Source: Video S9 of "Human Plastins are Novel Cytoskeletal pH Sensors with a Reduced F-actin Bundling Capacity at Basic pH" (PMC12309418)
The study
The authors ask whether the actin-bundling proteins plastin 2 (PLS2) and plastin 3 are affected by pH, using purified proteins and living fibroblasts whose intracellular pH (pHi) is set with nigericin, which equalises it with the pH of the buffer.

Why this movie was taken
It is one of a set comparing PLS2 variants. A Xenopus laevis XTC fibroblast transiently expresses human PLS2 carrying S5D (mimics phosphorylation at Ser5) and H207Y (histidine 207 changed to tyrosine, intended to mimic uncharged histidine). Left: mEmerald-PLS2-S5D/H207Y (green). Middle: mCherry-β-actin (magenta). Right: merge. Cells were imaged on polylysine-coated glass, 100x objective, 1 frame per min: about 10 min before clamping (label: pHi 7.4), then about 25 min in each nigericin buffer. The printed label gives the condition; the last is pHi 8.0. The printed minutes appear to restart with each condition. Scale bar 20 µm.

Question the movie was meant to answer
Where is this PLS2 variant in the cell relative to actin, and does its distribution, or that of actin, change when intracellular pH is changed?

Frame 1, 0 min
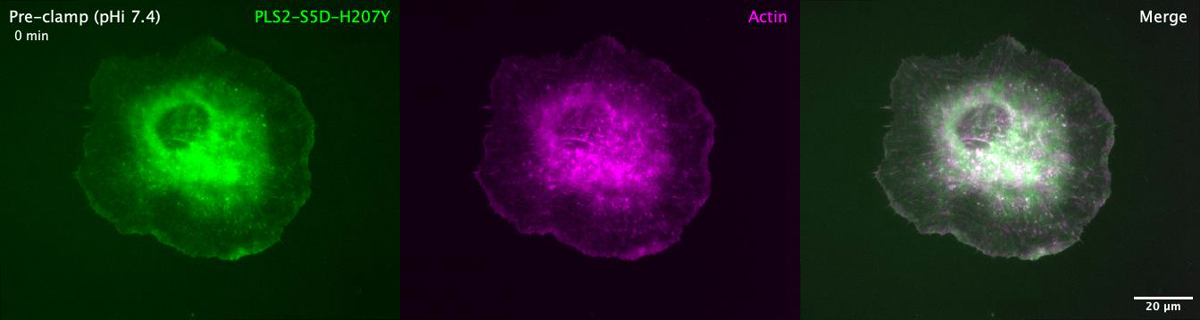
This Xenopus fibroblast spreads on polylysine by polymerising actin at its margin. In such cells, Arp2/3-branched networks typically push the membrane outward, flow back toward the cell body and disassemble, while crosslinkers organise the filaments. Plastin 2 is one of these: its two actin-binding domains grip neighbouring filaments, and its N-terminal EF-hand regulatory region makes bundling calcium-sensitive. Ser5 phosphorylation, mimicked here by S5D, is reported to favour actin association. H207Y is meant to hold position 207 as if uncharged, the state a histidine favours at higher pH. If protonation of that residue controls binding, this variant's placement should respond less to the clamp; actin and its other regulators may still be pH-sensitive.

Before clamping, the cell is well spread, with a broad, thin lamella around a thicker centre. Both PLS2 and actin mark a narrow, discontinuous rim at the margin, so some of the variant probably sits on peripheral actin. Most PLS2 signal, however, surrounds the nucleus, which is comparatively dark, so the protein is largely cytoplasmic. Actin is also bright and punctate there, and its lamella contains fine fibres that PLS2 marks only weakly. Greater cell thickness and unbound protein probably contribute to the central signal, so overlap there is weak evidence of binding.

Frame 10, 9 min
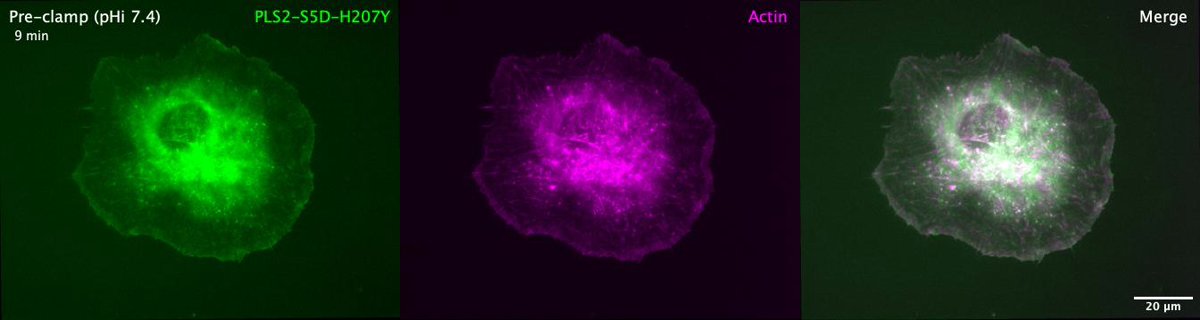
The cell keeps its actin system near steady state while remodelling its edge locally, which sets the baseline for the clamp. Over these nine minutes its spread area hardly changes, but the margin shifts unevenly: small notches along the lower edge smooth out, while the bright actin- and PLS2-rich patch there at the start fades. Local switching between protrusion and pausing, with assembly and disassembly nearly balanced overall, would explain this.

Behind the rim, actin puncta and short fibres rearrange around the nucleus and across the inner lamella, and some fine radial fibres become clearer. PLS2 also faintly marks some of these fibres, especially toward the pointed side of the cell, so a fraction probably associates with them; slight focus changes could add to their clarity. Most of the variant remains perinuclear, with no lasting shift to the edge. Rim patches that come and go within minutes therefore cannot by themselves be read as a pH response later.

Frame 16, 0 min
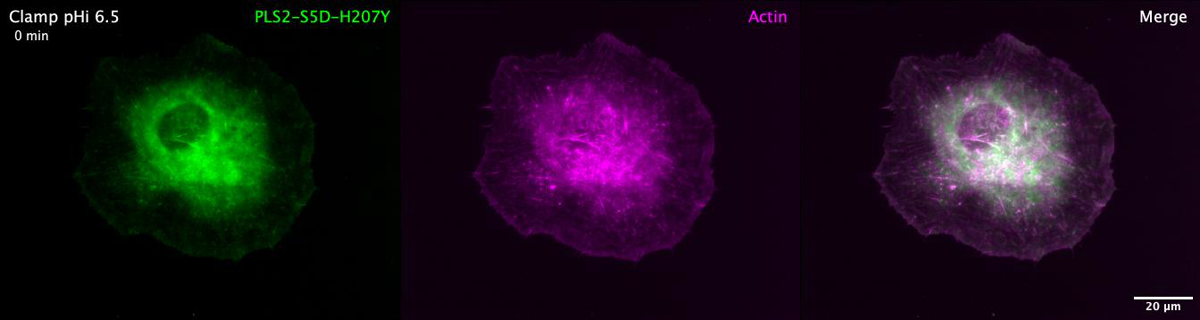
The fibroblast has just entered the pH 6.5 nigericin buffer, in which this ionophore exchanges K⁺ for H⁺ and drives the cytosol toward the buffer's pH; at 0 min, equilibration may be incomplete. The cell keeps its spread outline, so its adhesions and overall actin scaffold survive the switch. The PLS2 rim has faded: its excess over the neighbouring lamella is less than half of what it was, and many small PLS2 puncta are less distinct, while most of the variant stays around the nucleus. Actin at the margin keeps its brightness and stands out only a little less, because the lamella behind it brightens slightly. The edge filaments therefore seem to remain, and plastin has faded there more than actin has.

PLS2 still marks a few short fibres at the lower side of the nucleus, matching actin bundles there, so some variant probably still binds actin. The signal outside the cell, which is not cellular plastin, also vanishes with the buffer change, and mEmerald itself dims in acid, so rim fading alone does not show that PLS2 has detached.

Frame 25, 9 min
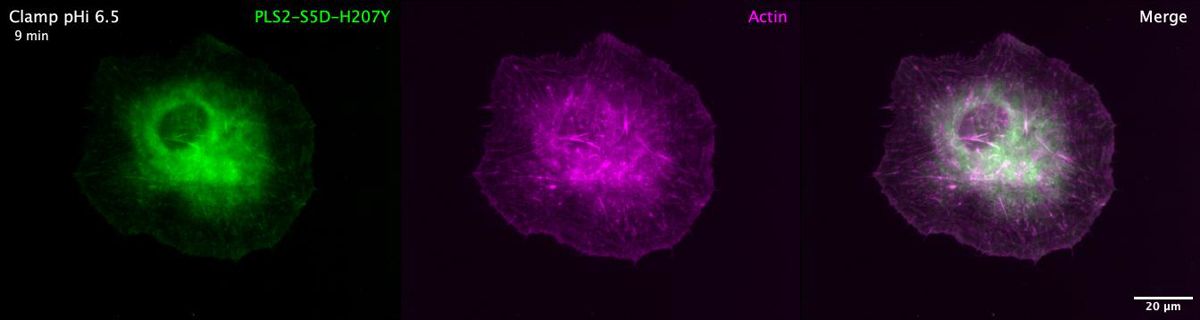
Held in the acidic buffer, the fibroblast becomes almost still at its margin while its actin slowly sharpens into more distinct structures. The outline changes by about 40 µm² in nine minutes, against about 115 µm² before the clamp, so edge remodelling has largely stopped. Under the cell centre, actin still rearranges during the first five minutes or so: the brightest clustered actin dims by about a tenth, and the bundles beneath and beside the nucleus stand out more clearly, mostly in place. The actin rim does not shrink; it and the lamella behind it brighten gradually. Filaments may therefore keep accumulating in bundles and at the edge while turnover slows. Cofilin is known to disassemble actin less effectively at low pH, so slower disassembly could help, though lower background or a focus shift could also sharpen central bundles.

PLS2 still follows the bundle beneath the nucleus and faintly marks radial lamellar fibres, so acid probably does not abolish this variant's actin association. Its rim fades a little further within about five minutes and then holds, although actin there increases.

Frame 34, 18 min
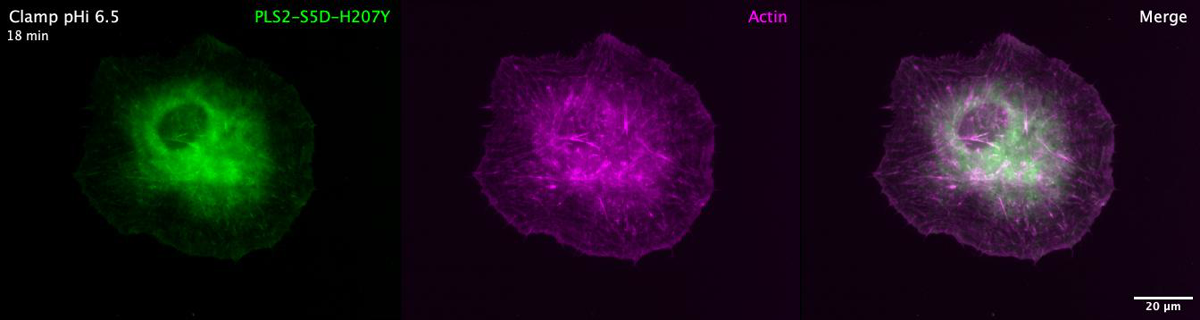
The fibroblast's actin has settled into a nearly arrested pattern in acid. The bundles beneath and beside the nucleus, many small puncta and the short lamellar fibres keep their positions, and the margin neither advances nor retracts. Had retrograde flow continued at the micron-per-minute speeds known from XTC lamellipodia (PMC5539718), actin features near the edge should have been displaced or replaced over nine minutes, so flow is probably strongly reduced. Net assembly has not stopped entirely, because actin at the still rim grows about a tenth brighter and the central structures gain contrast. Continued addition with slow, cofilin-limited disassembly fits, but nigericin can also disturb mitochondria and ATP supply, so low pH is not the only possible cause. Exchange of subunits in place cannot be seen here.

PLS2-S5D/H207Y remains mainly perinuclear, with faint signal on lamellar fibres and no recovery of its rim. Its trace on the bundle beneath the nucleus is steady, so the fraction bound there appears to be retained, and acid produces no further clear redistribution.

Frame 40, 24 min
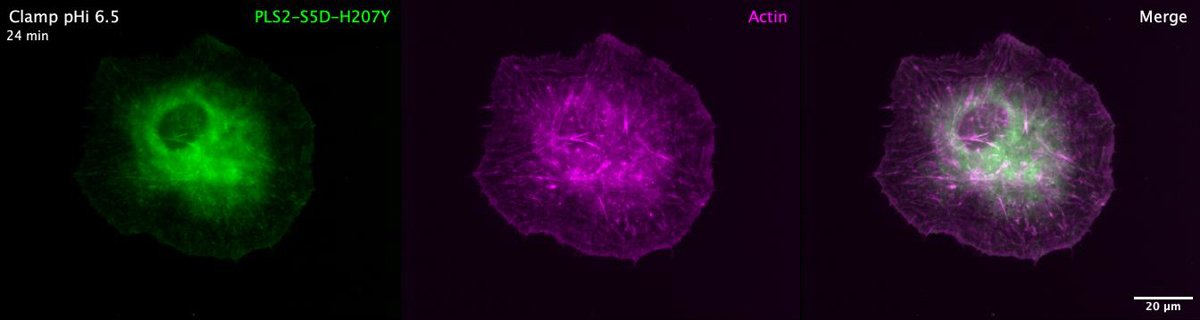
The fibroblast stays arrested in acid, with no visible reorganisation of actin or PLS2 over these six minutes. The actin bundles beneath and beside the nucleus, the puncta and the short lamellar fibres keep their shapes and positions, and the margin neither protrudes nor retracts, although actin at the rim is still brightening very slightly. A network without myosin pulling, flow or net disassembly would look like this. The intact outline and sharp bundles also argue against a cell that is detaching or breaking down, although they cannot show whether its ATP supply is normal.

PLS2-S5D/H207Y also holds its mainly perinuclear pattern, with faint signal on lamellar fibres and little at the rim. Its trace beneath the nucleus persists, so there is no sign of slow, continuing release from actin. The acid state has therefore nearly levelled off and can serve as a reference for the next buffer. If edge motion or the PLS2 rim returns as pH rises, the arrest was reversible; if not, lasting damage from nigericin becomes more likely.

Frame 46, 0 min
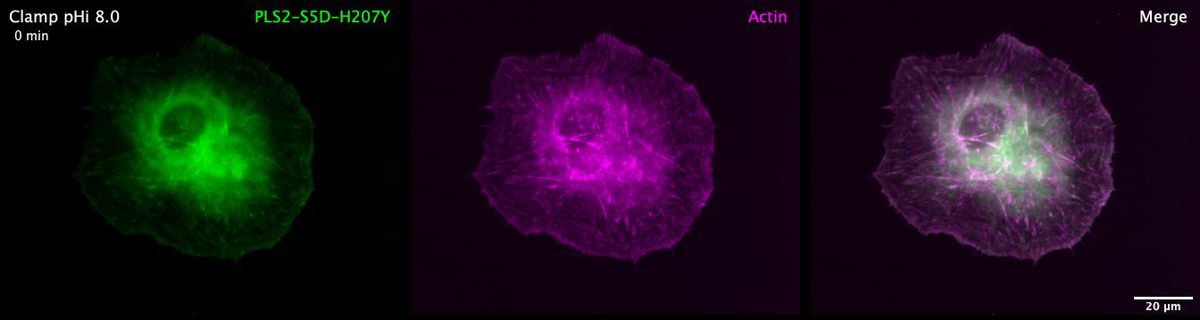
The fibroblast enters the pH 8.0 nigericin buffer with its outline and main bundles intact, but its centre changes more across this switch than at any time during the acid clamp. Central actin becomes hazier, individual puncta are less distinct, and the nucleus now stands out as a dark area. Actin released from filaments, or a thicker cell centre as the buffer changes ion and water balance, could do this. A focus shift may add to it, but companion cells carrying other PLS2 variants also gain central actin signal at this step, so a chance focus change is unlikely to be the whole cause. mCherry is too pH-insensitive for recovery from acid quenching to explain the haze.

PLS2-S5D/H207Y stays mainly perinuclear, yet its rim partly returns: its excess over the lamella roughly doubles, to about 60% of the pre-clamp level, while the actin rim hardly changes. General recovery of mEmerald from acid should also brighten the centre, which barely rises, so a small shift toward edge actin is possible. PLS2 also stands out more on the lower end of the bundle beside the nucleus and less at one end of the bundle beneath it, perhaps partly because the focal plane changed. Cytosolic pH may still be rising.

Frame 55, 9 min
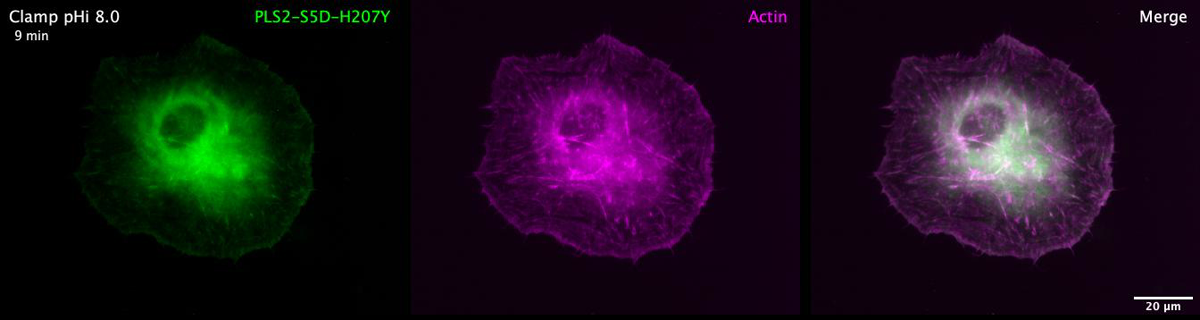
The fibroblast does not resume edge dynamics during its first nine minutes at pH 8.0. Its outline stays fixed, and the basal puncta and lamellar fibres hold their places, with no visible flow or new protrusions. One actin bundle is not stable, however: the arm of the bundle beneath the nucleus that points toward the bright perinuclear cytoplasm dims by about a third, while actin at the rim continues to brighten slightly. Local disassembly there would fit renewed cofilin activity at alkaline pH, though the spreading haze could also hide the bundle. If low pH alone had caused the edge arrest, protrusion should begin to recover once the cytosol turns alkaline. That explanation is now weaker, and a lasting effect of nigericin or high-K⁺ buffer, perhaps through ATP supply, becomes more likely. Slow equilibration or recovery remains possible.

The central haze persists while the bundle beside the nucleus sharpens slightly, so focus alone explains the haze less well; a thicker centre or more diffuse actin may contribute.

PLS2-S5D/H207Y remains mainly perinuclear, with faint lamellar streaks. Its modest rim is largely kept, so this variant does not leave the edge as alkaline conditions continue.

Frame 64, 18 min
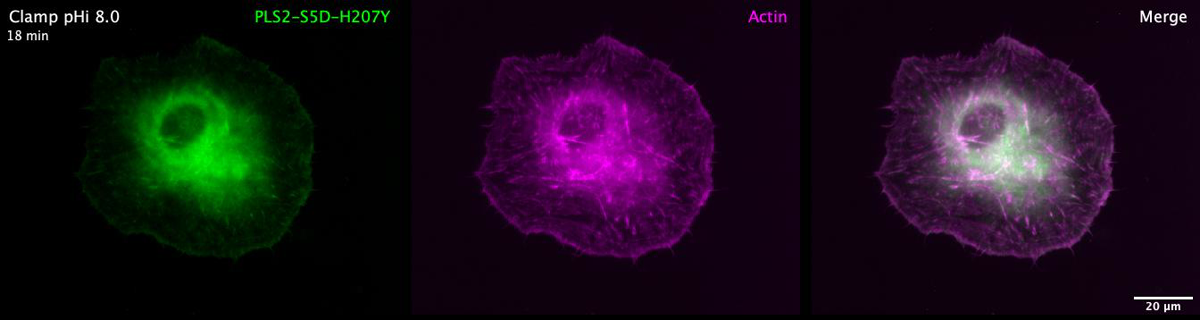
The fibroblast's margin remains arrested through 18 minutes at pH 8.0, but its central actin is not inert. The arm of the bundle beneath the nucleus that had been dimming is largely lost, most quickly at about 14 minutes, leaving a short stub at the far edge of the nucleus. The bundle beside the nucleus, the basal puncta and the short lamellar fibres persist, and the actin rim brightens, so a general loss of focus or bleaching does not explain it. Alkaline pH is known to favour cofilin-driven disassembly, and severing or detachment of this one bundle is a plausible cause, though the movie does not show which. Nigericin usually equilibrates cytosolic pH within minutes, so slow equilibration looks unlikely to be what holds the edge still. Low ATP or the high-K⁺ buffer may do so, although very slow recovery cannot be excluded.

PLS2-S5D/H207Y stays mainly perinuclear, with a modest rim and faint lamellar streaks. It overlaps actin along the lower end of the bundle beside the nucleus and only faintly marks what remains beneath the nucleus, though the bright cytoplasmic pool nearby makes this tentative. Prolonged alkaline clamping does not otherwise redistribute it.

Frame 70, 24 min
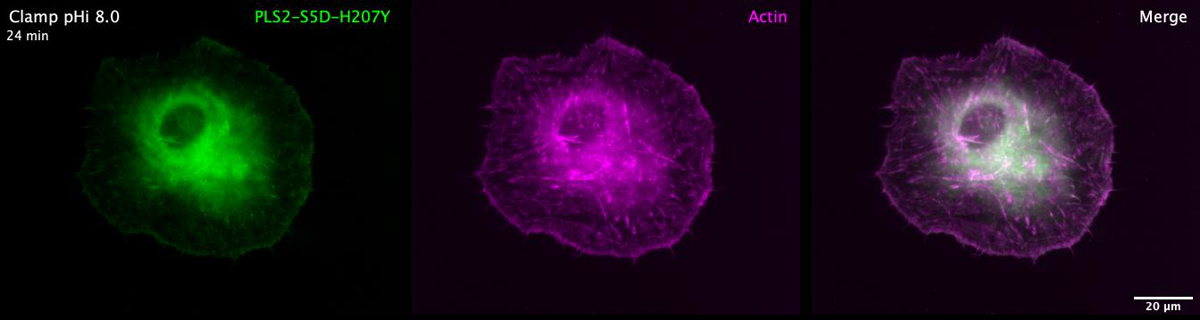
The fibroblast ends the alkaline clamp with its margin still arrested. The remaining stub beneath the nucleus, the bundle beside it, the central actin clusters and the lamellar fibres hold their positions over these six minutes, and the actin rim is at its brightest of the movie. Edge motion has therefore not returned within about 25 minutes at pH 8.0, so acid alone does not explain the arrest; a lasting effect of nigericin or high K⁺ could. That buffer does not freeze every cell, however, because a companion cell with S5D/H207K retracted its margin at pH 8.0.

PLS2-S5D/H207Y stays mainly perinuclear, with faint lamellar streaks and a modest rim that stands about half as far above the lamella as before the clamp, although rim actin stands out more than ever. Bleaching, or loss of the dynamic network that PLS2 had marked, could explain the gap.

Companion cells with histidine 207 give the comparison: in them wild-type and S5D PLS2 lose rim signal and gain central signal on going from pH 6.5 to 8.0. This variant does neither, as expected if replacing histidine 207 removes that response. It was already mostly cytoplasmic, though, and each variant is represented here by one cell.

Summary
This fibroblast maintains its spread shape with a thin actin lamella and an actin-rich rim, where crosslinkers such as plastin can join filaments. Before clamping (0–9 min), the edge remodelled locally. PLS2-S5D/H207Y was mainly perinuclear, but also marked a narrow rim and, faintly, some lamellar fibres.

At the first pH 6.5 frame the PLS2 rim had faded by more than half against the lamella, while actin there kept its brightness. The margin then became almost motionless to 24 min. Central actin rearranged for about five minutes, and bundles and rim went on brightening slowly, probably because disassembly had slowed.

On entering pH 8.0, central actin became hazier around a dark nucleus and the PLS2 rim partly returned. Edge motion did not return by 24 min. One arm of the actin bundle beneath the nucleus was lost, mostly by about 15 min, while other bundles persisted and the actin rim kept brightening. PLS2 remained mainly perinuclear. Acid alone does not explain the arrest.

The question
PLS2-S5D/H207Y is mainly cytoplasmic around the nucleus, with minor fractions at the actin rim and on some fibres (pre-clamp 0 min). Its rim weakens in acid (pH 6.5, 0–4 min) and recovers to about half its pre-clamp contrast at pH 8.0 (0–24 min); the centre changes little between acid and alkaline clamps. Acid quenching of mEmerald and the buffer change leave the acid loss uncertain. Companion cells make the difference clear: wild-type and S5D PLS2, with histidine 207, sit on rim and fibres in acid, then lose rim signal and gain central signal at pH 8.0, whereas S5D/H207K stays on fibres and spikes. H207Y thus resembles a permanently low-binding form without the large alkaline release. Actin does change: it sharpens in acid and becomes hazy in the centre at pH 8.0. One cell per variant cannot show how general this is.

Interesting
1. The edge arrest outlasts acid: the margin stays still through 24 min at pH 8.0. The companion cells' margins also quieten in acid, so the variant is probably not the cause. ATP depletion or high K⁺ could be, yet an S5D/H207K cell retracted at pH 8.0. I am confident of the stillness, unsure of the cause. Clamp at pH 7.4 throughout, measure ATP, and track single actin speckles or use FRAP.

2. Actin keeps accumulating at a still rim: its contrast over the lamella roughly doubles from pH 6.5, 0 min, to pH 8.0, 24 min, while PLS2 there lags. Assembly may outlast protrusion, with other crosslinkers holding the filaments. Confidence in the increase is moderate; bleaching and differing fluorophores limit the comparison. Use a pH-insensitive tag on PLS2, a bleaching control and FRAP at the rim.

3. One bundle is lost selectively: the arm beneath the nucleus fades at pH 8.0 and drops fastest at about 14 min, while the bundle beside it persists. Alkaline-activated cofilin or detachment could remove it. Confidence is moderate, since central haze may hide part of it. Confocal stacks and cofilin depletion would test this.

